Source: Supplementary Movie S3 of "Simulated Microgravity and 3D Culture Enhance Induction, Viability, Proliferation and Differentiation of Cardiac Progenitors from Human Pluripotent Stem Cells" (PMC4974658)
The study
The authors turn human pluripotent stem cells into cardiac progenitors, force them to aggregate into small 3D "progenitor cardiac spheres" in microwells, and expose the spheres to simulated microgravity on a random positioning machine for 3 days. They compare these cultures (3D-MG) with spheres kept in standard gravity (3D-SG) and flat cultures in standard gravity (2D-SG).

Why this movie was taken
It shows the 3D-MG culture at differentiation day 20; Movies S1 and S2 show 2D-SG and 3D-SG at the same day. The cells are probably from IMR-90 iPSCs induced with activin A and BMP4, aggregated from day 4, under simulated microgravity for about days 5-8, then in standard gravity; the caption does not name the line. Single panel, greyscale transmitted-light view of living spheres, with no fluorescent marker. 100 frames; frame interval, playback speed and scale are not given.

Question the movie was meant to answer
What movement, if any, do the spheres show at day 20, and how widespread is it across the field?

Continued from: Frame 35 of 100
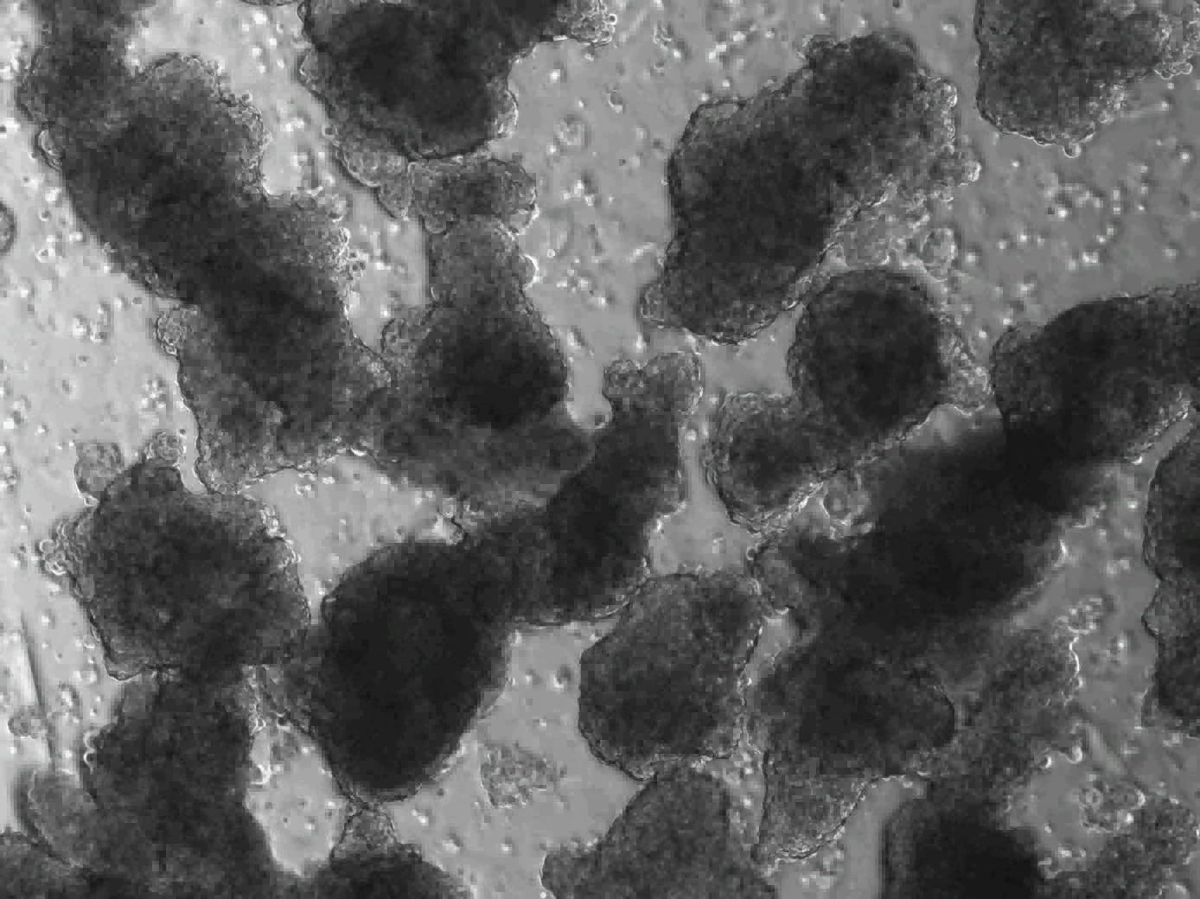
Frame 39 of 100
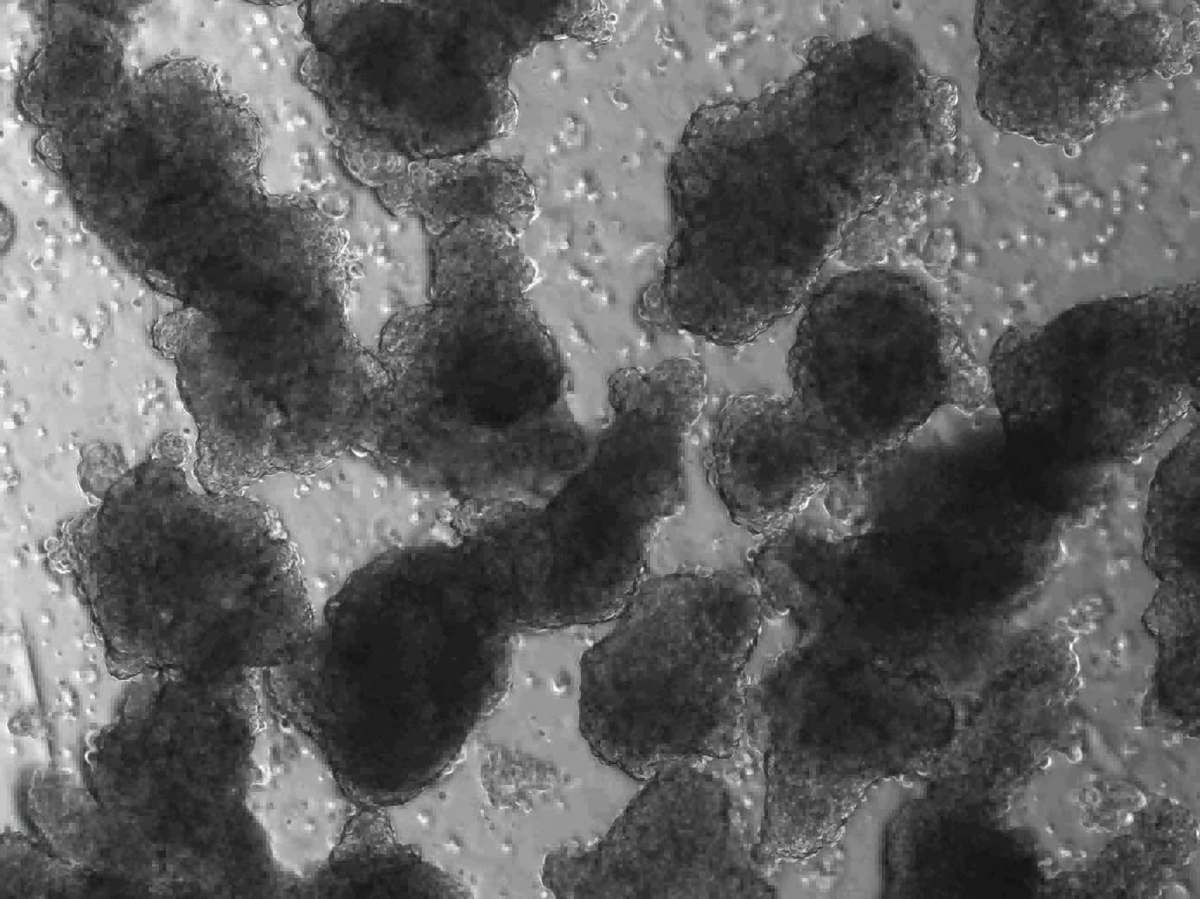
The upper-left chain and the large dark aggregate relax, each ending the beat that began just before. The dark aggregate has lost more than half its displacement by frame 36 and nearly all by frame 37; the lower-left sphere, which it had pushed aside, swings back with it, narrowing the slit toward the chain and closing the gap beside the neck. The chain's upper flank bulges most at frame 36 and is back by frame 37, as quickly as after its contraction near frame 23. Similar returns would be expected if calcium removal lets crossbridges detach and stretched contacts recoil.

The lower-left sphere does not round up, so its own cells are probably still between beats. The upper-right aggregate shifts once more at about frames 38 and 39. Its earlier shifts came near frames 11, 21 and 30, so it now repeats at roughly nine-frame intervals, about twice as often as the lower-left sphere. The movement is small, but that repetition makes a spontaneously beating aggregate with a faster pacemaker likely.

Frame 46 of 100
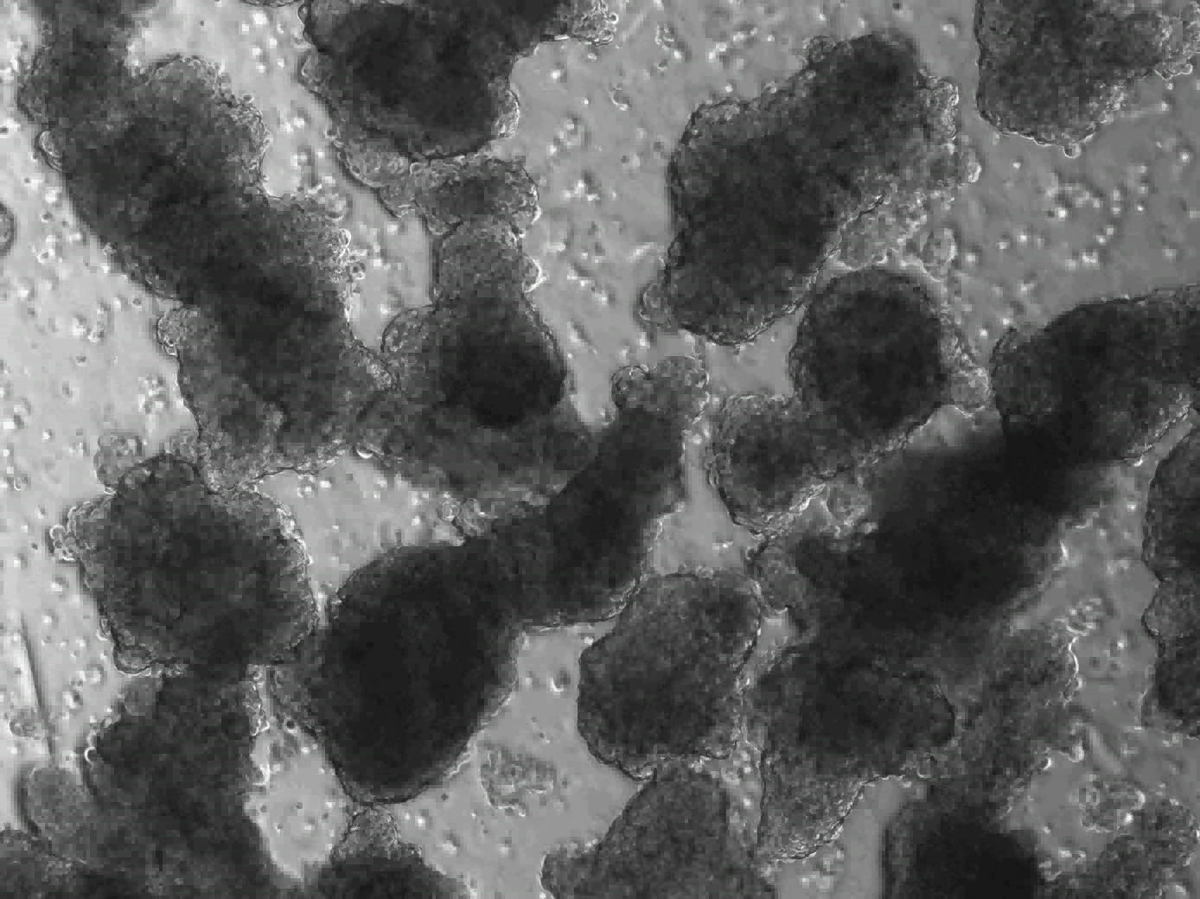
The fused tissue at lower right contracts first in this interval, a third time, at frame 42: its rounded lower lobe is drawn in, its upper lobe shifts, and it has largely relaxed by frames 44 to 45. This comes about 19 frames after its last beat. The lower-left sphere then contracts a third time at frame 46. It rests in its angular shape until frame 45, then abruptly rounds up and the cell clusters on its upper edge are drawn inward, closing the slit toward the chain. Its roundings at frames 6, 26 and 46 are separated by two equal intervals of about 20 frames, the first real support for a regular rhythm. Without a known frame interval, it cannot be given as beats per minute.

The lower-right tissue has now led the sphere by about one, three and four frames in successive rounds. A lead that changes argues against one wave conducted across the field and favours separate pacemakers. The upper-left chain shortens along its lower part at frame 46, about 11 frames after its last beat. Since it fired without the sphere near frames 23 and 35, this overlap is probably two different rhythms coinciding, though the sphere also presses on the chain where they touch.

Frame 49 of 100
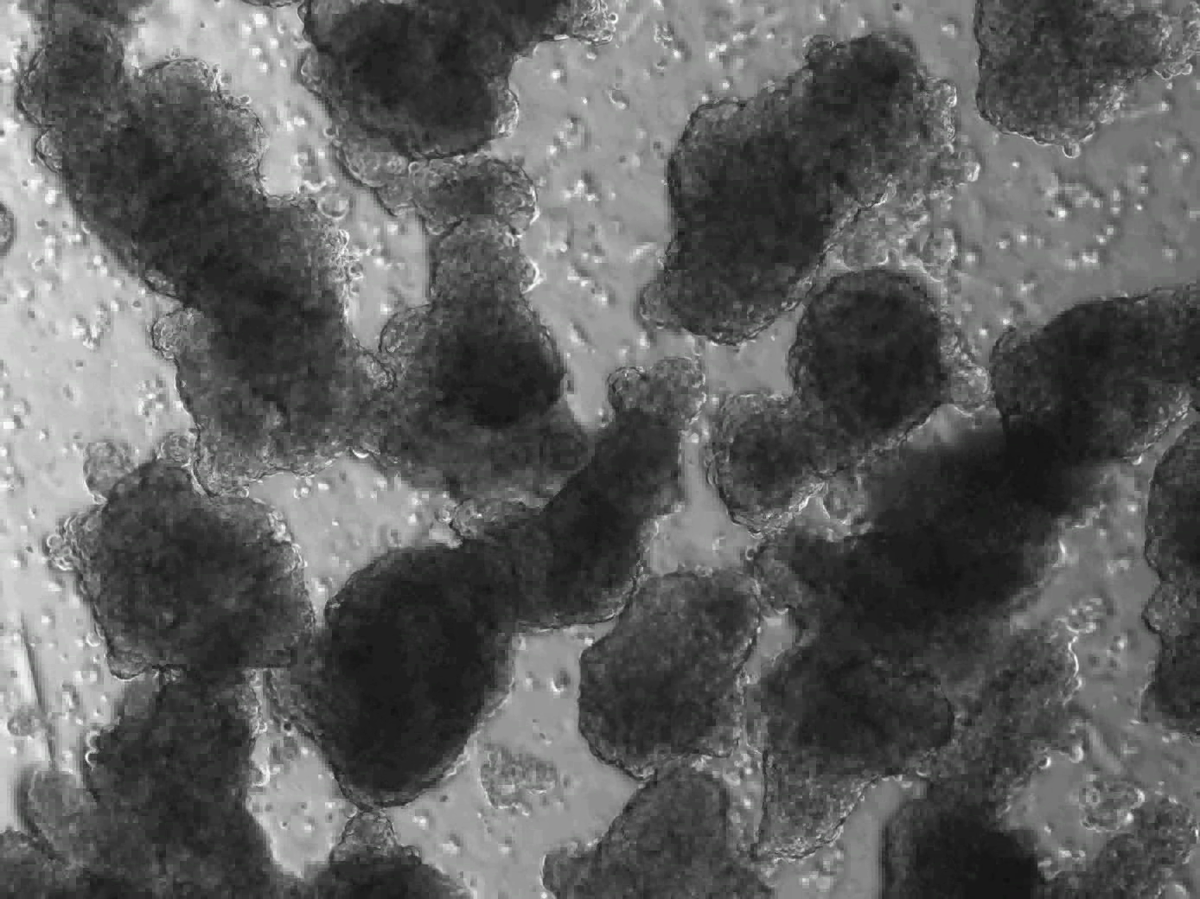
The lower-left sphere relaxes from its third visible beat. It is still fully rounded at frame 47, has recovered about a third of its movement by frame 48 and nearly three-quarters by frame 49. Its outline becomes angular again, the cell clusters on its upper edge spread outward, and one re-emerges in the gap beside the upper-left chain. All three beats show the return beginning two frames after the rounding, so sustained contraction lasts only a small part of the roughly 20-frame cycle. That consistency suggests that calcium release and removal follow much the same course each time, although calcium itself is not seen.

The large dark aggregate, displaced away from the sphere during the beat, comes back with it, as expected of passive contact. The upper-left chain's outer flank bulges at frame 47 and settles by frame 49, finishing its own contraction at almost the same time. Tissue at the right edge shifts at frames 47 to 49, about 27 frames after its previous movement, and the upper-right aggregate shifts again on its nine-frame spacing. Several rhythms therefore run side by side.

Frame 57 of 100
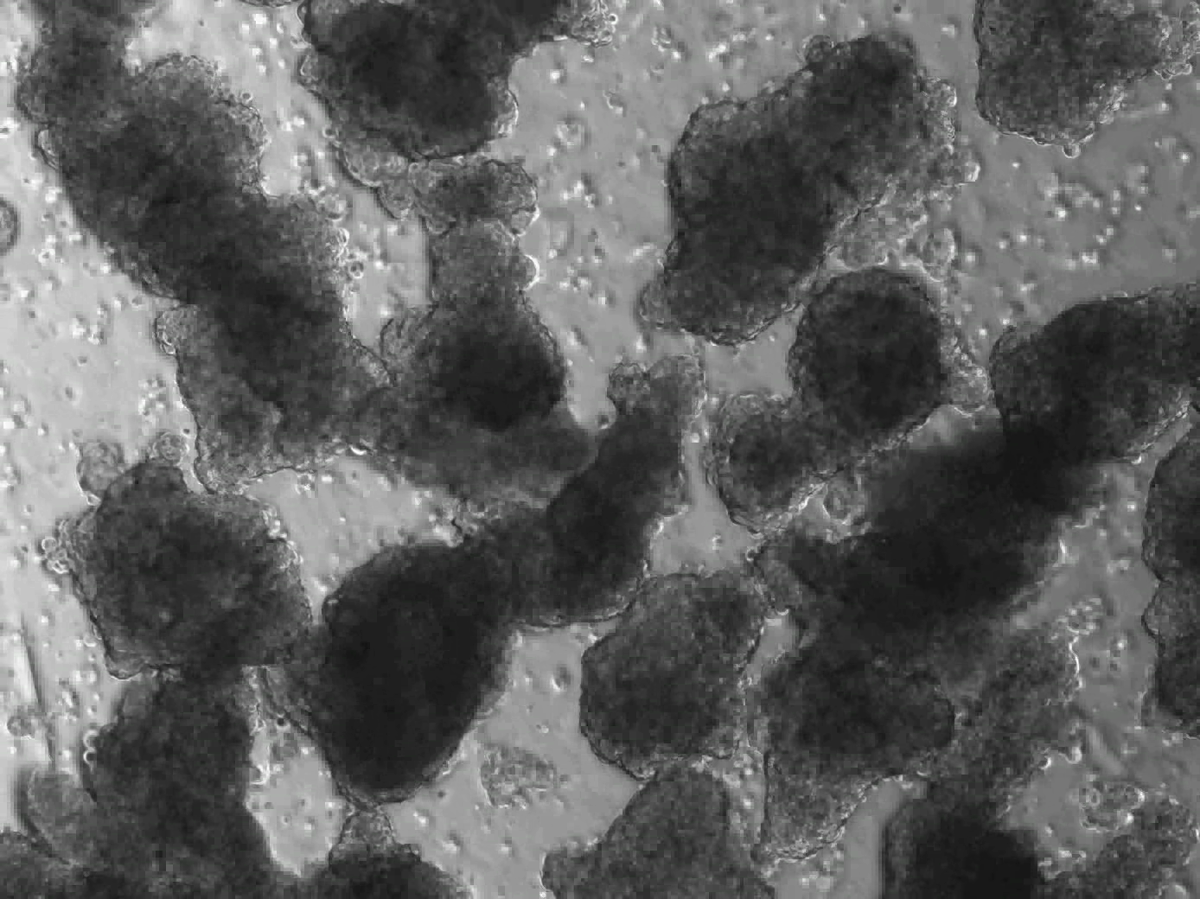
The lower-left sphere is in the resting part of its cycle. Its cells settle slowly back to the relaxed, angular shape and do not round up, as in the pauses after the first two beats. If the roughly 20-frame rhythm holds, it should contract again near frame 66, which will test the regularity. The membrane may be slowly depolarising meanwhile, but that cannot be seen here.

Other aggregates beat during this pause. The sphere at lower centre shifts at about frames 53 to 57 and the upper-right aggregate at frames 54 to 56, both small movements that repeat earlier ones. At frames 56 and 57 the upper-left chain starts to contract again, about 11 frames after its last beat, its lower part shortening and its upper flank bulging outward. The large dark aggregate and its neck also begin to contract at frame 57 and push the lower-left sphere outward. Four such chain contractions at intervals of 11 to 12 frames, mostly while the sphere rests, make a separate and faster pacemaker in the chain likely.

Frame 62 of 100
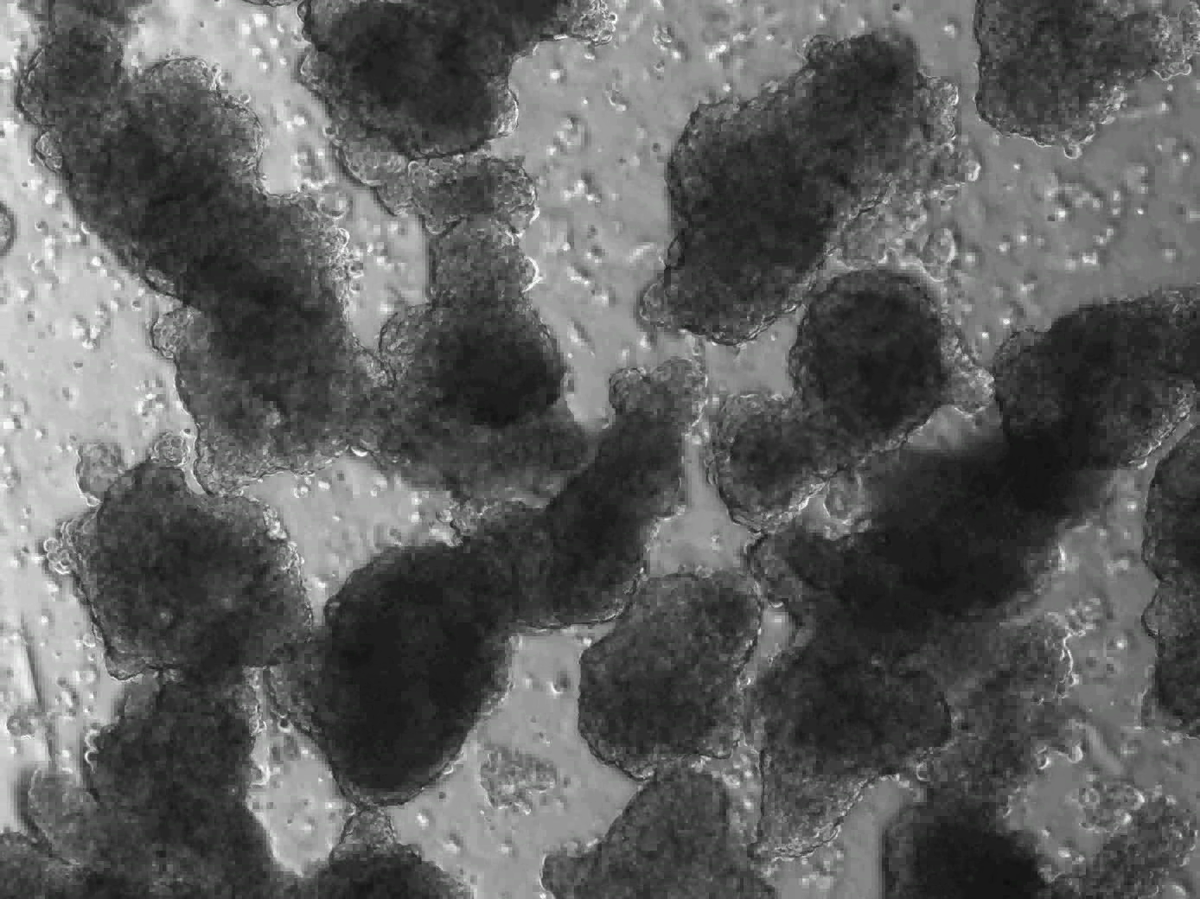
The large dark aggregate and its neck complete a third beat of their own, peaking at frame 58 and relaxing by about frame 60. As at frames 15 and 35, the aggregate shifts toward the lower-left sphere and its far lower margin draws in. The sphere is pushed outward, widening the slit toward the chain, then swings back; it never rounds up, so its own cells are between beats. The intervals of about 20 and 23 frames show a less regular rhythm than the sphere's.

The upper-left chain finishes contracting at the same time. Its upper flank bulges most at frame 58 and is nearly back at frame 59, and the cell cluster on its outer flank, drawn up at frame 57, returns with it. Such a quick return fits calcium removal and elastic recoil in coupled cardiomyocytes. At frames 61 and 62 the fused tissue at lower right contracts a fourth time, about 19 frames after its last beat, again before the lower-left sphere. Three neighbours have thus moved in two separate events while the sphere was resting, which is hard to explain by pulling from that sphere.

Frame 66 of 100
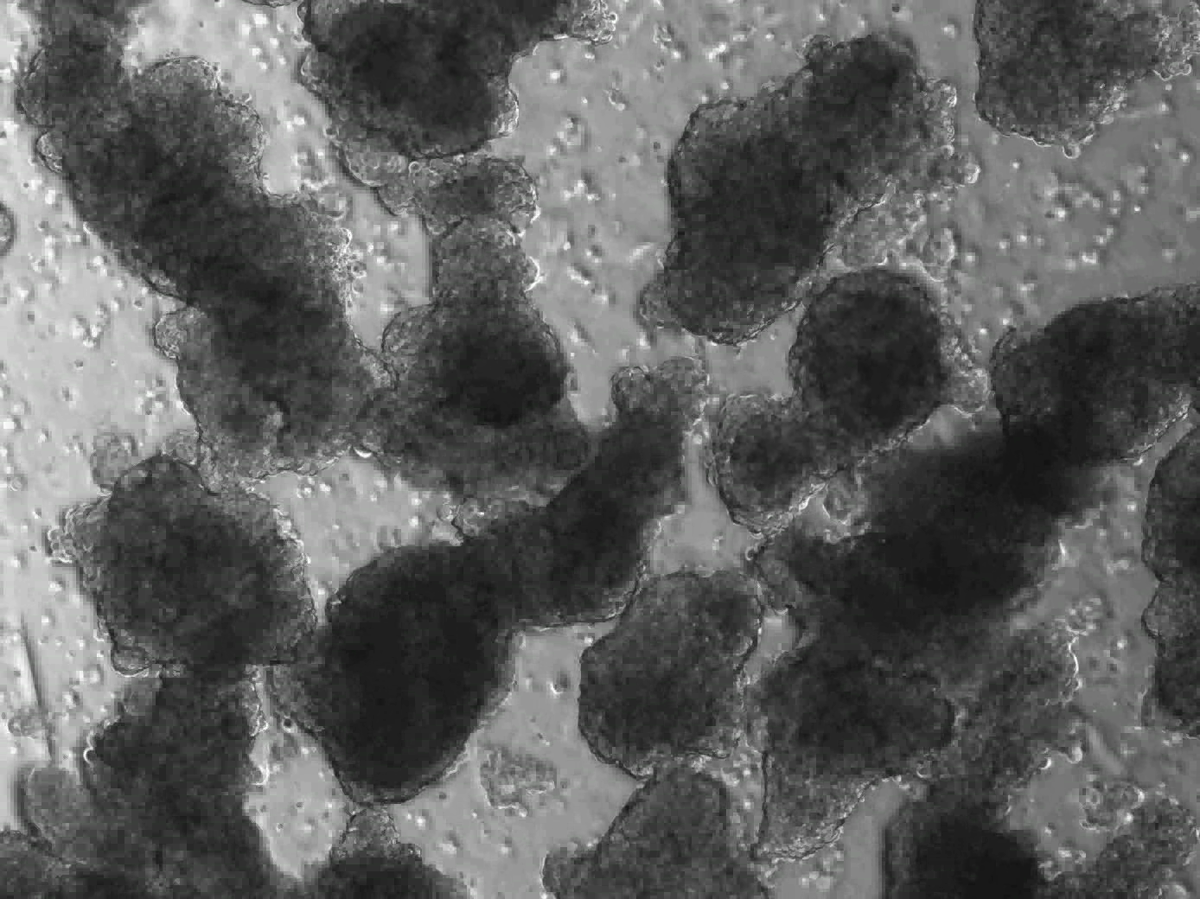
The lower-left sphere contracts for a fourth time, at the moment its earlier rhythm predicted. Its cells hold the relaxed, angular shape through frame 65, then within one frame the sphere rounds up: the lower corner draws in, the cell clusters on its upper edge are pulled inward, and the slit facing the upper-left chain closes. Beats at frames 6, 26, 46 and 66 make three nearly equal intervals, so a regular rhythm is now well supported. This is what spontaneously depolarising pacemaker cells would produce by repeatedly exciting coupled cardiomyocytes, although neither voltage nor calcium is seen. The all-at-once shortening suggests that excitation spreads through the sphere faster than one frame can resolve.

The tissue attached below the sphere is stretched, and the dark aggregate, neck and dark sphere are displaced at the same moment, most simply by passive force. The fused tissue at lower right, by contrast, has already relaxed by frames 64 to 65. It led the sphere by about one, three, four and now five frames, so its clock runs slightly faster and independently. The upper-right aggregate makes another of its nine-frame movements at frames 63 to 65.

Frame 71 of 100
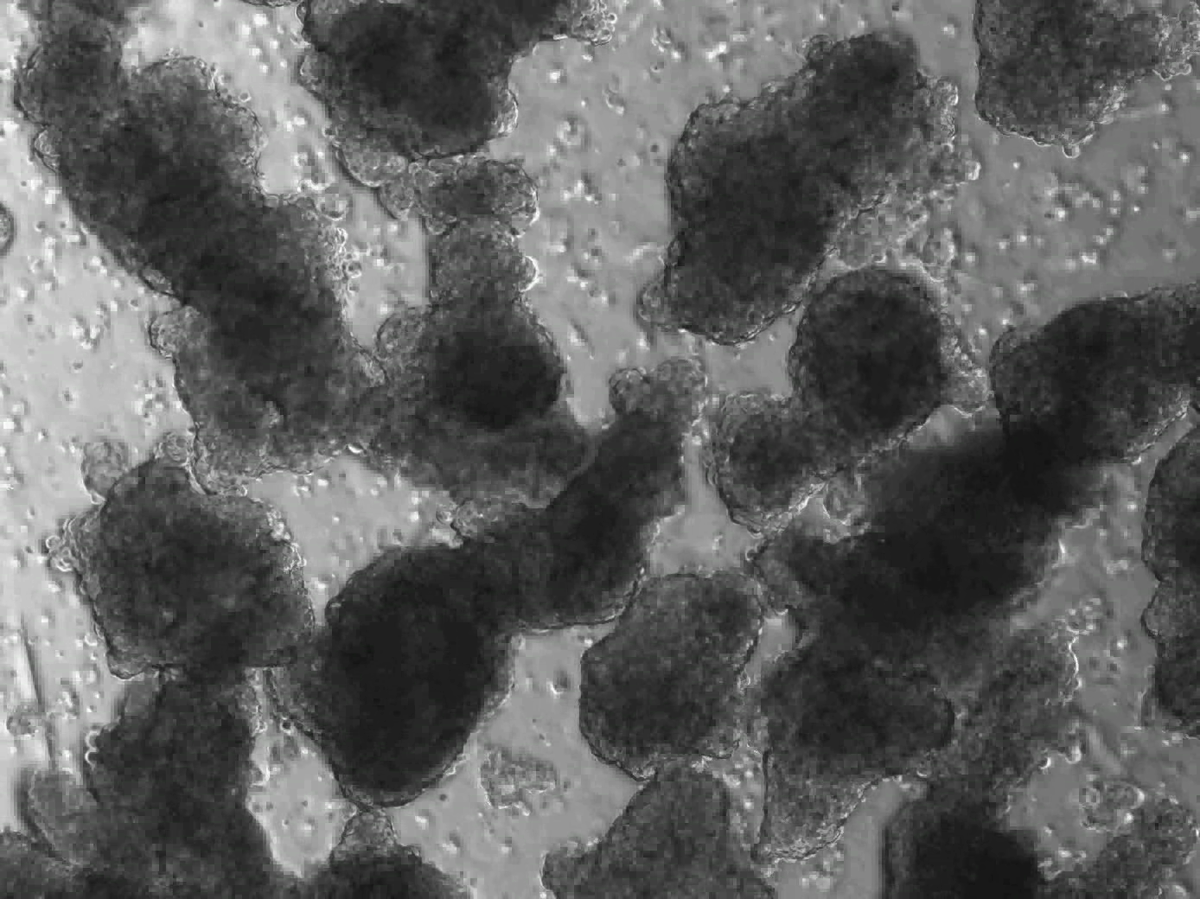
The lower-left sphere relaxes, completing its fourth visible beat. It is fully rounded at frame 67, has begun to recoil by frame 68, and by frame 69 its lower corner spreads back and its upper cell clusters move outward, one re-emerging beside the upper-left chain. The rest of the return is slower, over several more frames. The return begins two frames after rounding, as in the earlier beats, so calcium is probably cleared with much the same time course each time.

The upper-left chain contracts on its own schedule during this recoil. At frames 67 and 68 its lower part shortens by nearly 3%, the cell cluster on its outer flank is drawn up and the upper flank bulges outward, then it settles by about frame 70. The same pattern was seen near frames 23, 35, 46 and 57, so the outward movement of the flank is part of the chain's beat rather than evidence against it. Five events at intervals of 11 to 12 frames now support a separate, faster pacemaker in the chain. The large dark aggregate shows no beat of its own here and only returns as the sphere lets go.

